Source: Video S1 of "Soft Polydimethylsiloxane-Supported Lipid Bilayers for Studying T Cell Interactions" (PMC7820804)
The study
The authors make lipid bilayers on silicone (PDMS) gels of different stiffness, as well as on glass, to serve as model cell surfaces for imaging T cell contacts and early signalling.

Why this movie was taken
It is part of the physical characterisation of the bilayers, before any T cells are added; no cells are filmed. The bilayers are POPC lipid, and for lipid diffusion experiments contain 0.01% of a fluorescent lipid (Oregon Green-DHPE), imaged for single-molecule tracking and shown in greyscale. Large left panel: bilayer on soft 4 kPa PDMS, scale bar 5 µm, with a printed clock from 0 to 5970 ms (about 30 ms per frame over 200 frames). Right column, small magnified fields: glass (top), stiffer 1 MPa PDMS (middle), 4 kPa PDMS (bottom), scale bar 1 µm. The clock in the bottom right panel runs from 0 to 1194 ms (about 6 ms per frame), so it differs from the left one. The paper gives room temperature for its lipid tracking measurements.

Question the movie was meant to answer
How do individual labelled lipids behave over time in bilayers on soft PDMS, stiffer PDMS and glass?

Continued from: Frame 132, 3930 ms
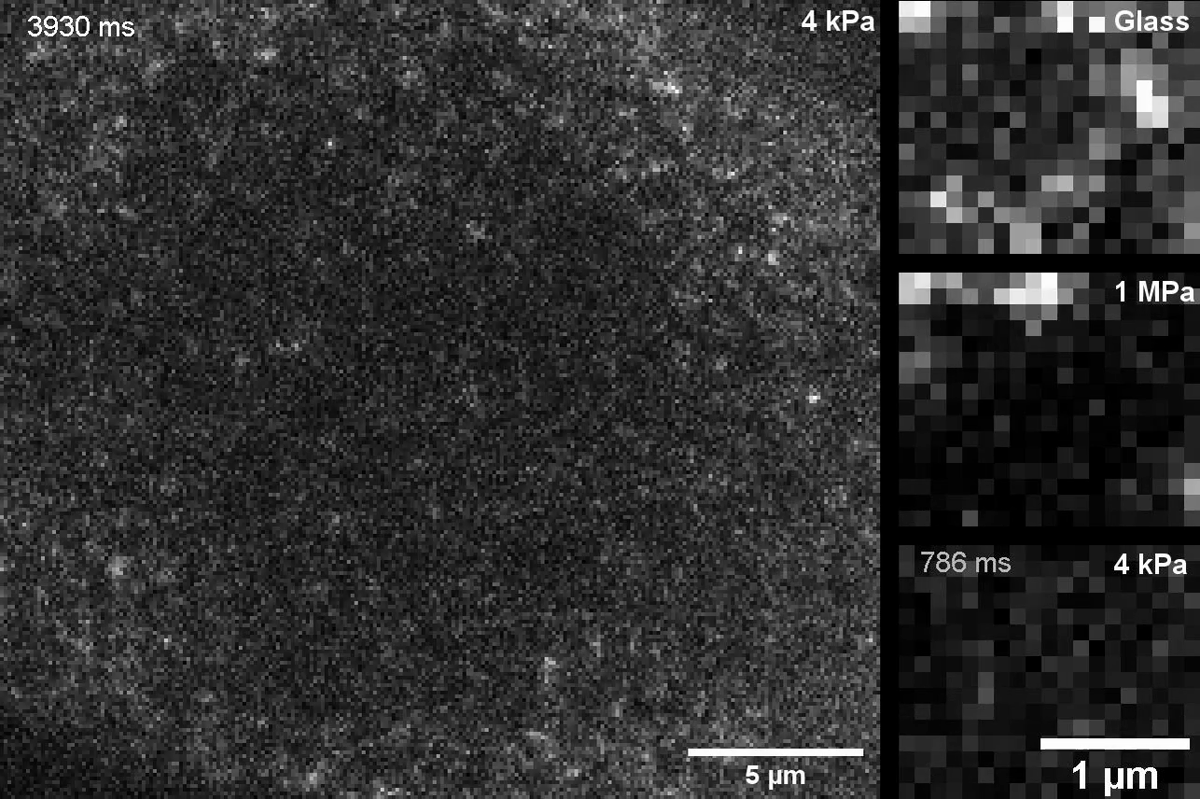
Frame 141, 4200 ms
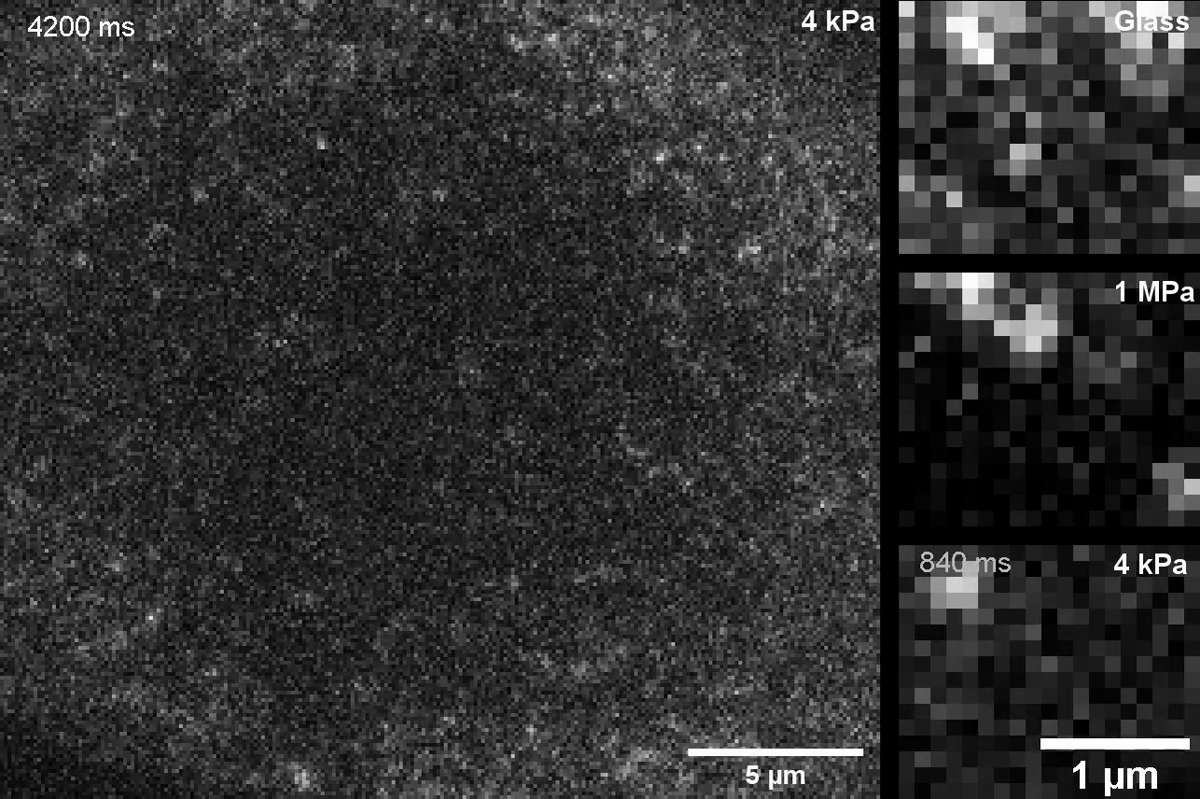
The soft 4 kPa bilayer keeps its long-lived slow label while fresh lipids keep diffusing past. Left of top centre, the label stays in view in every exposure through 4200 ms and within about 0.4 µm of its 3720 ms position. Free diffusion at 1 µm²/s would typically give 1.4 µm over those 480 ms, so hindered motion remains the best reading. The right-margin spot dims and spreads but stays within roughly 0.4 µm until about 4080 ms, then is hard to follow, through release, bleaching or noise. In the small field, a label at the upper edge by 828 ms brightens and lies 0.2-0.3 µm away at 840 ms, probably a lipid that entered from that edge.

On 1 MPa PDMS, the upper lipid moves inward, then stays within about 0.2 µm from 804 to 840 ms, against 0.4 µm expected. This may be brief slowing or a chance pause. Another appears at the upper edge by 828 ms. On glass, a lower-left lipid moves about 0.3 µm in 24 ms to the edge, as expected.

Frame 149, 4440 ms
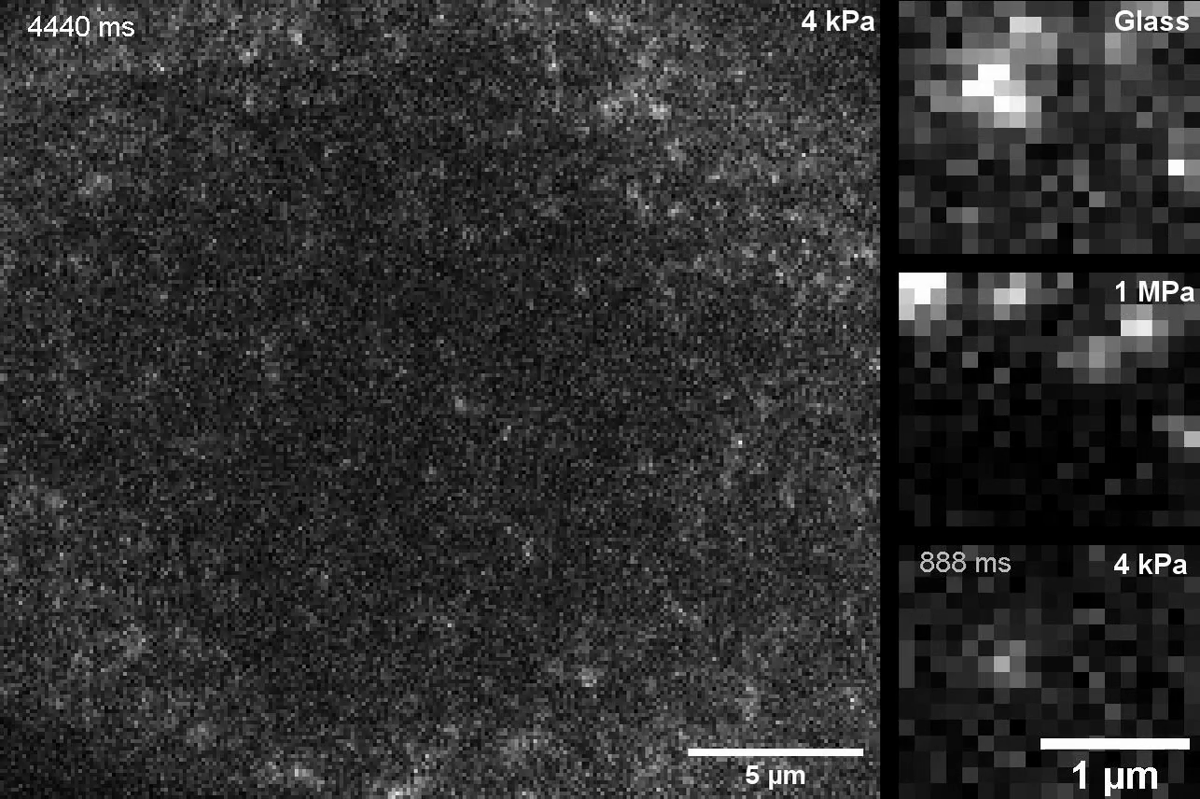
Labelled lipids in the soft 4 kPa bilayer again separate into fast and slow populations. In the small field, the upper-left lipid becomes an arc at 846 ms that runs from near its former position to the left edge, about 0.5 µm long. That suggests one lipid travelling during a single 6 ms exposure, over three times the typical step at 1 µm²/s, though a second lipid entering at the edge could contribute. The field then looks empty from 858 to 882 ms, until a label appears at 888 ms about 0.7 µm inside the nearest edge. It may have recovered from a dark state, or crossed in quickly if lipids here move faster than that rate.

On wide 4 kPa, the slow label left of top centre shifts only 0.3-0.4 µm by 4410 ms, against 0.9 µm expected, and is dim but still present at 4440 ms. The creep fits hindered motion better than rigid adhesion.

On glass, a lower-left lipid wanders about 0.25 µm from 858 to 870 ms, as expected. On 1 MPa PDMS, an upper lipid barely moves over those 12 ms, while signal grows at the upper-left corner as lipids probably enter.

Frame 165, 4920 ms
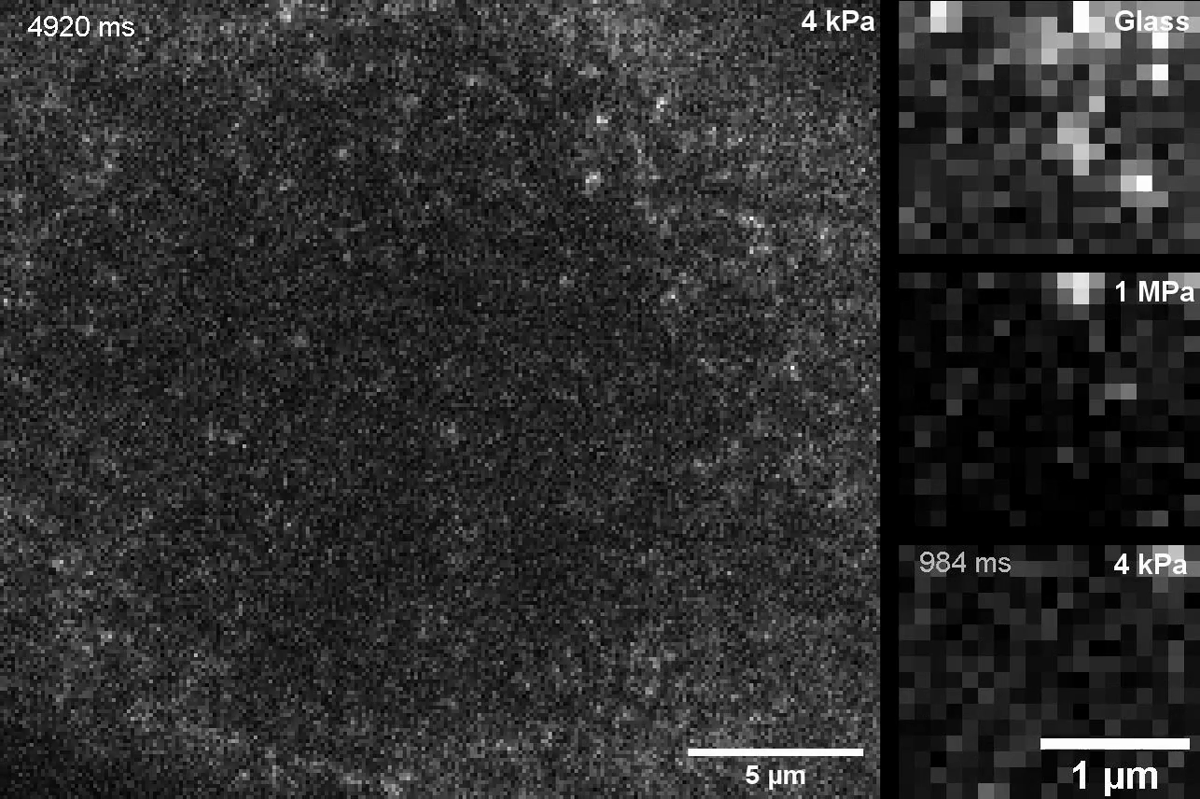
The soft 4 kPa bilayer now gives its longest unobstructed track in the small field, and it is brisk. The lipid that appeared at 888 ms is visible in eight consecutive exposures. It wanders about 0.4 µm by 918 ms, close to the 0.35 µm typical at 1 µm²/s, then jumps about 0.5 µm by 924 ms and 0.3 µm more to the upper edge by 930 ms. It is gone at 936 ms, so it probably left across that edge. Its steps average about 0.26 µm (root mean square) against 0.15 µm at 1 µm²/s, suggesting 2-3 µm²/s for this one short track.

On 1 MPa PDMS, the right-hand lipid probably grazes the edge at 936 ms, returns about 0.4 µm inward by 966 ms, then dims with little movement. The upper lipid drifts to the top edge and lingers there. On glass, the upper-left signal shifts about 0.3 µm by 906 ms, then fades.

On wide 4 kPa, the slow label left of top centre stays in view in every exposure from 4440 to 4920 ms and within about 0.4 µm from 4530 to 4920 ms, against 1.2 µm expected, which again suggests hindered motion.

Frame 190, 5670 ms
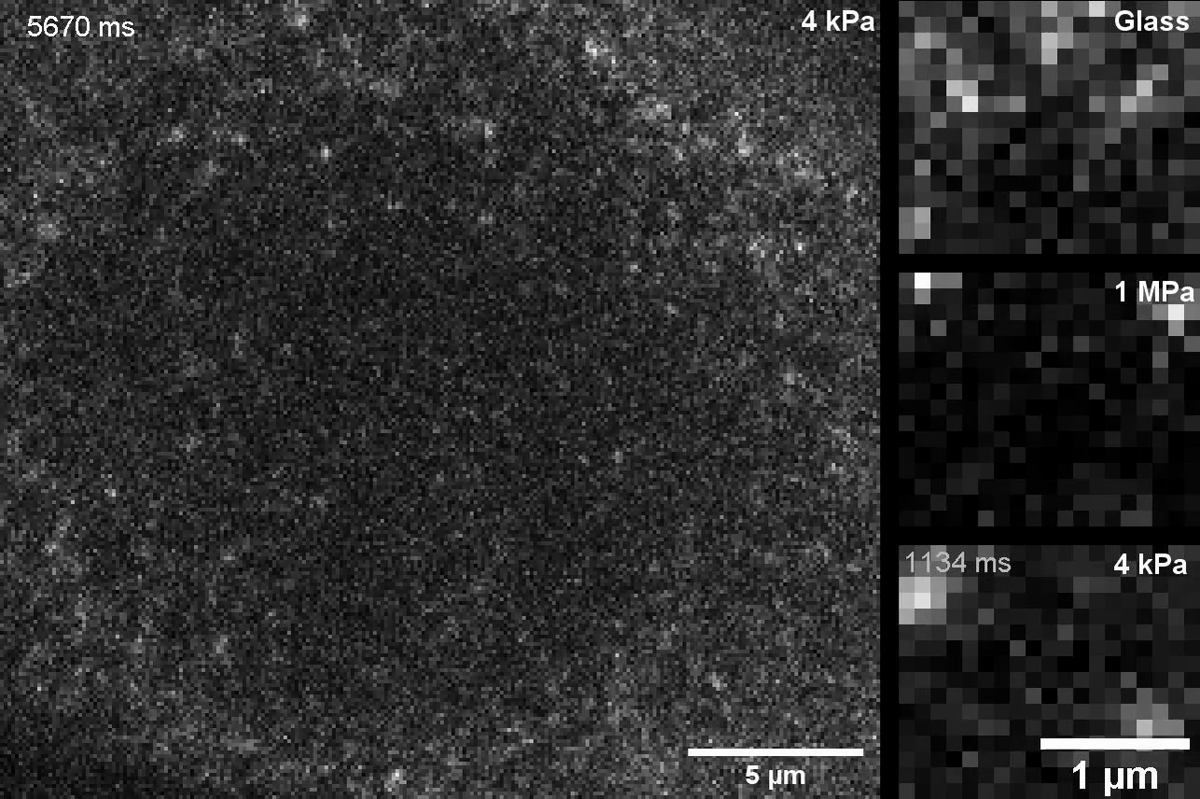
Mobile lipids now give several short tracks on soft 4 kPa, and they take long steps. One in the small field stays in view from 990 to 1020 ms with steps of about 0.1-0.5 µm, averaging near 0.3 µm (root mean square), twice that expected at 1 µm²/s, and reaches the lower edge. Another appears at 1038 ms, is bright at 1044 ms and smears out by 1056 ms. At 1122-1134 ms a third moves about 0.5 µm to the upper-left edge while a fourth lingers at lower right.

On 1 MPa PDMS, probably one labelled lipid walks to the lower edge. The dim right-hand lipid shifts about 0.3 µm by 1008 ms, 0.3 µm more by 1032 ms and nearly 0.4 µm by 1056 ms, close to the 0.3 µm typical per 24 ms at 1 µm²/s, and by 1074 ms it has probably left. Its earlier dimming was not final dye loss. On glass, the upper-left label moves about 0.35 µm by 1086 ms, as expected, then stays within roughly 0.2 µm.

On wide 4 kPa, the slow label left of top centre is undetected only at 5040-5070 ms, probably a blink, and stays within about 0.3 µm from 5280 to 5670 ms, against 1.2 µm expected, supporting hindered motion.

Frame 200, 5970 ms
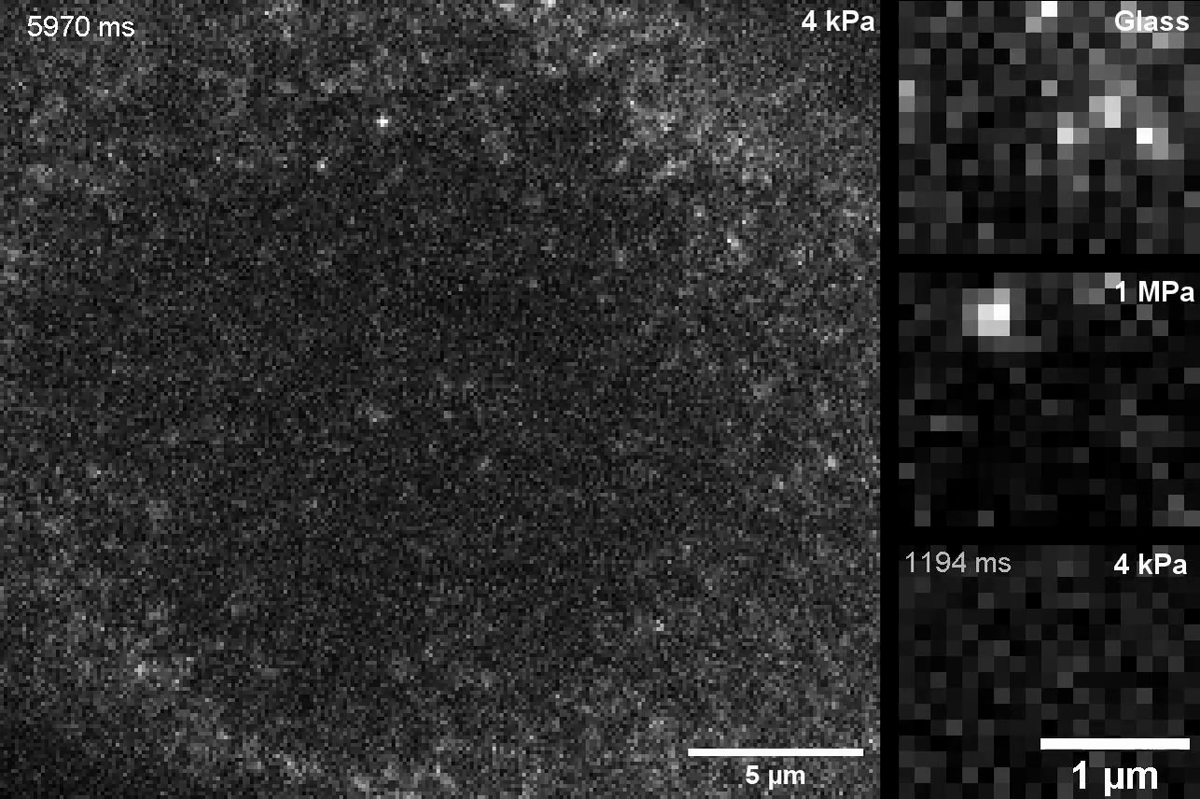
The movie ends with lipids still mixing in all three bilayers, and a few labels on soft PDMS that barely move. In the small 4 kPa field, one label reaches the upper-left edge by 1134 ms, while another on the right moves about 0.5 µm upward between 1134 and 1146 ms, against 0.2 µm typical at 1 µm²/s. A later one is followed from 1158 to 1182 ms in steps of about 0.1-0.4 µm and is gone by 1188 ms. These tracks again point to faster diffusion on the soft gel, though they are few.

On 1 MPa PDMS, an upper-edge lipid takes 0.1-0.3 µm steps and ends further inside. On glass, a lower-left one wanders within about 0.3 µm for 42 ms, then disappears.

On wide 4 kPa, the slow label left of top centre stays within about 0.5 µm for 300 ms, against 1.1 µm expected. A bright new one 2 µm away appears within one exposure at 5880 ms, with no visible approach, and holds within 0.1 µm to 5970 ms. Like the earlier sudden arrival at 1980 ms, it could be a vesicle or aggregate landing, or a dark label at a trap recovering.

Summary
The system is a cell-free POPC bilayer in which Oregon Green-DHPE lipids report random, two-dimensional diffusion. Lipids move on all three supports from the first tenths of a second. On 1 MPa PDMS, one label can be followed for 150 ms (546-696 ms), ending about 0.7 µm away, as expected for 1 µm²/s. Glass gives similar walks (6-48, 282-306 and 708-750 ms). In the small 4 kPa field, mobile labels are fewer and briefer but take longer steps, as at 48-78, 888-930, 990-1020 and 1158-1182 ms. Labels pass and separate independently, and vanish by leaving, bleaching or blinking. Countable spots fall on 1 MPa from about five to one per frame and dim on wide 4 kPa, probably through bleaching, while glass stays near four.

The wide 4 kPa membrane also holds slow labels. One near and then below the centre persists from 0 to about 2040 ms. Another appears suddenly left of top centre at 1980 ms and is visible in 131 of 134 exposures to 5970 ms. Both creep continuously, at roughly 0.1 µm²/s, so they are hindered rather than rigidly stuck.

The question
The movie shows that bilayers on glass, 1 MPa and 4 kPa PDMS are fluid, with individual lipids taking irregular, undirected paths. It also gives a provisional ranking. Glass and 1 MPa look alike: steps of about 0.15 µm per 6 ms, and fluorescence fluctuations that fade as expected for about 1 µm²/s. On small 4 kPa, linked steps average near 0.28 µm (root mean square) and fluctuations fade markedly faster, as expected for about 3 µm²/s or more. This rests on roughly one label per frame in one 2 µm field, and assumes that the 6 ms clock, printed only on the 4 kPa panel, applies to all three. Other work found equal lipid diffusion, about 1 µm²/s, on oxidised PDMS and glass (PMC10413950), but 6-7 µm²/s on a soft polydopamine cushion (PMC5449062). The wide 30 ms view favours slow molecules, because fast ones smear, so their true fraction is unknown. Many trajectories from larger matched fields would be needed.

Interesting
1. The two long-lived slow labels on wide 4 kPa wander under about 1.5 µm in 2-4 s, roughly ten times slower than a free lipid. Each could be a small aggregate, a bound vesicle, or a lipid in a patch gripped by the gel. Brightness lasting four seconds makes several dyes plausible. I am confident that motion is hindered, but not that each is one molecule. Counting bleaching steps, with dye on bare gel as control, would test this.

2. Lipids on small 4 kPa seem to move about three times faster than on glass, perhaps because a soft gel drags less on the lower leaflet. My confidence is moderate: the same pattern appears in several tracks, but the sample is small. Faster imaging at lower label density, leaflet-selective quenching and FRAP would help.

3. Two slow labels on wide 4 kPa (1980 and 5880 ms) reach full brightness within one exposure without approaching. Landing from solution or dark-state recovery could do this; washing away free vesicles before imaging would separate them.

4. The wide membrane stays dimmer centrally throughout, and centre and margin both lose about an eighth of their signal. This parallel loss favours uneven illumination over stronger bleaching at the centre. Imaging a uniform immobile dye would confirm it.

